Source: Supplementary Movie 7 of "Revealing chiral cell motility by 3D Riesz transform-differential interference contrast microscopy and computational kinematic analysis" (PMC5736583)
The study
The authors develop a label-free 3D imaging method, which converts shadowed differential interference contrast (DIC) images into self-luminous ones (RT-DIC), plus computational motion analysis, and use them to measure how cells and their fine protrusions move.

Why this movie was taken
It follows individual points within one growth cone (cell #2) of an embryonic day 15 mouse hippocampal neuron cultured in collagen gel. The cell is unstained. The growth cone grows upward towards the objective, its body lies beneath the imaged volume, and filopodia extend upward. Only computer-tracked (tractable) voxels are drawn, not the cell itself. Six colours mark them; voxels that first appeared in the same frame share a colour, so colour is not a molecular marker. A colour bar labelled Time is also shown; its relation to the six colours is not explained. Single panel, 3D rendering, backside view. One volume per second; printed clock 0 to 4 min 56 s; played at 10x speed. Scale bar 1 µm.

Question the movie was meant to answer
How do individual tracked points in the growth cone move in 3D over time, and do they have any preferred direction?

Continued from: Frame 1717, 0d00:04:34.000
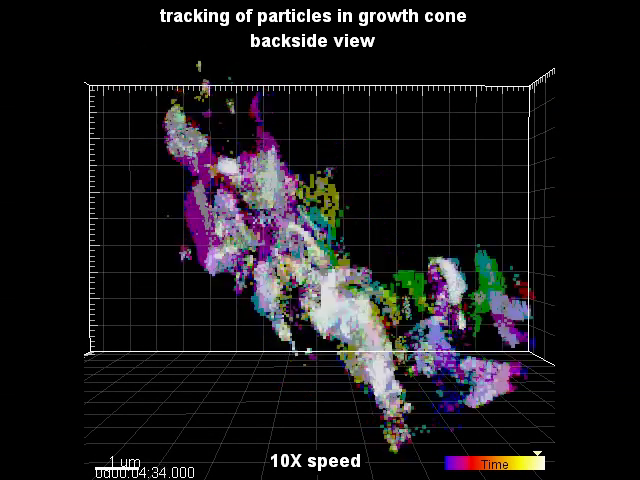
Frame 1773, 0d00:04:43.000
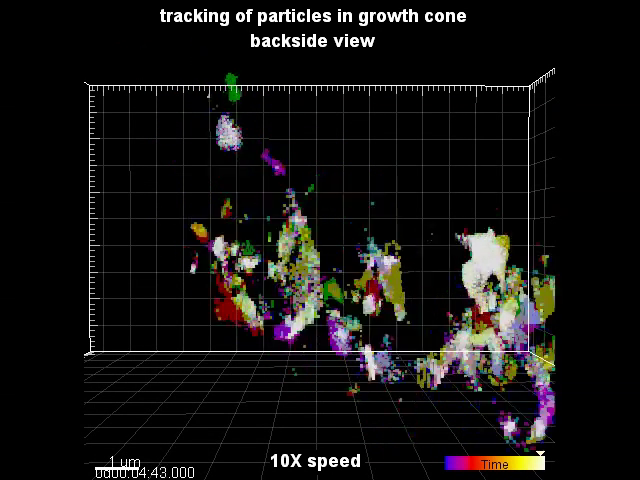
The growth cone's rearrangement breaks up, so the 9 µm band was several neighbouring protrusions rather than one structure. By 277–279 s it has split into separate, more upright columns. These shift toward the opposite flank, which itself edges outward by about 0.8 µm. The central column and the bridge of features over its tip jump roughly 0.5 µm or more together by 280 s, then mostly drop out by 282 s. Such sudden disappearance of the central and basal mass is more likely lost tracking than withdrawal.

Nearest the tips, a compact feature climbs steadily, about 0.75 µm in 9 s with almost no sideways movement, and a newer feature above it rises at a similar pace. At just under 0.1 µm/s this suits filopodial extension or a particle carried tipward along a protrusion. Meanwhile a deep patch near the far flank moves outward and about 0.5 µm toward the body. Opposite vertical movements argue against focus drift, and direction again depends on where a feature lies.

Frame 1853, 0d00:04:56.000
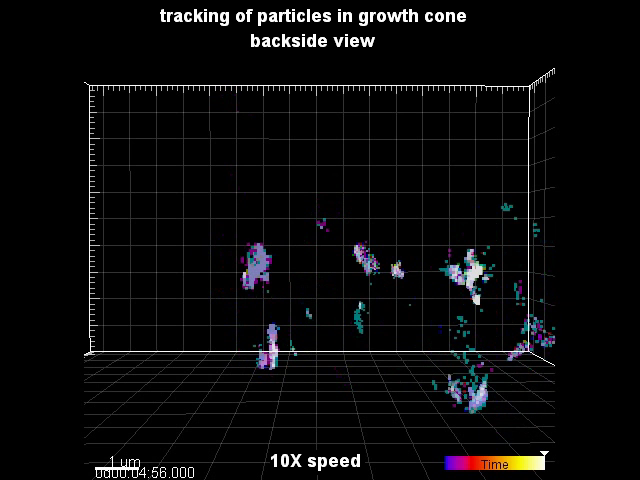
The growth cone's flanks draw together as most features drop out of tracking. The tipward features are lost by 288 s, one after edging further up, and the arched central shafts go too. RT-DIC of the same cell still shows a tall protrusion on that flank and a full cone, so this is lost tracking, not retraction.

From 288 to 294 s the far flank's bright loop leans and shifts about 0.7 µm toward the centre, while the opposite flank's compact patch moves roughly 0.4–0.5 µm to meet it, each also sinking about 0.4–0.5 µm toward the body or appearing to lean down. Opposite sideways motions could reflect actomyosin contraction across the cone or separate sweeps of protrusions. By 296 s the central fragments shift a further 0.4 µm or so toward the far flank, while the deepest cluster beneath it continues the other way.

Across these five minutes, sideways directions reverse and leave no clear net preference, but the tracked features do drift slightly toward the body. Bodyward steps outnumber tipward ones by about 51% to 36%, averaging 0.02–0.03 µm/s, which fits rearward actin flow partly masked by sweeping and extension.

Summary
A growth cone explores collagen with filopodia and veils. In growth cones generally, actin assembly at filopodial tips, rearward actomyosin flow and adhesion together decide whether protrusions extend or retract, and twist in the actin shaft can make them sweep. RT-DIC renderings of this same cell show a fan of filopodia present throughout, while the tracked part of it swells and shrinks. Tracked features filled out by 16 s, formed two flanks by 34 s, then slid sideways together from about 43 s until movement faded near 67 s. From 107 s protrusions moved sideways and, at 111–115 s, tipward; one side then swept round with its tips outrunning the bases (119–128 s) and returned (130–139 s), and one long filopodium folded rapidly (144–152 s). The cone moved partly tipward at 185–201 s, lost that gain by 213 s as it really shrank somewhat, rearranged at 237–274 s, and ended with its flanks drawing together. Sudden filling or loss of features mostly reflects tracking. Collagen away from the cell stays in place, so stage drift is excluded.

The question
Tracked features slide, sweep, bend, rise and sink, typically at 0.1–0.4 µm/s and briefly near 1 µm/s. Sideways directions are shared only briefly and reverse, leaving no clear net preference. Along the growth axis there is a weak but consistent one: 51% of moving patches step toward the body and 36% toward the tips, a net 0.02–0.03 µm/s seen in 21 of 29 ten-second blocks. In the authors' axial-velocity rendering of this cell, retracting area exceeds extending area about two to one. This fits retrograde actin flow, measured elsewhere at about 0.15 µm/s in filopodia (PMC8960877); here the net is smaller, probably because extension and sweeping are mixed in. Filopodia of other cells mostly rotate counterclockwise seen from the tip, and growth-cone filopodia have been reported to sweep similarly (PMC8960877). A single side view cannot show handedness, so such rotation is neither confirmed nor excluded here. This is one cell, and depth motion is hidden.

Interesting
First, material drifts bodyward inside protrusions that keep their height (43–49 s). I am fairly confident of the drift, less that actin carries it. Labelled actin imaged alongside RT-DIC, with myosin II or actin assembly inhibited, would test it.

Second, protrusions sweep one way and back (119–139 s) with tips outrunning bases. Individual filopodia turning about their bases fit better than the whole cone rocking, because base and tip do not move oppositely. Tracking each filopodium in three dimensions from the tip side would show whether the sweeps share a right-screw sense; reducing myosin V would test the cause.

Third, one filopodium's tip whips 1.5–2 µm in about 2 s (144–146 s), and by 152 s its distal half has folded about a kink. Confidence in the fold is good; lost adhesion or twist-driven buckling are guesses. Labelling adhesions and cutting single filopodia with a laser would separate them. The bursts of trackable features (10–16, 103–111, 182 and 237–249 s) hardly follow the cone's actual size or motion, so they are not evidence of a biological rhythm.

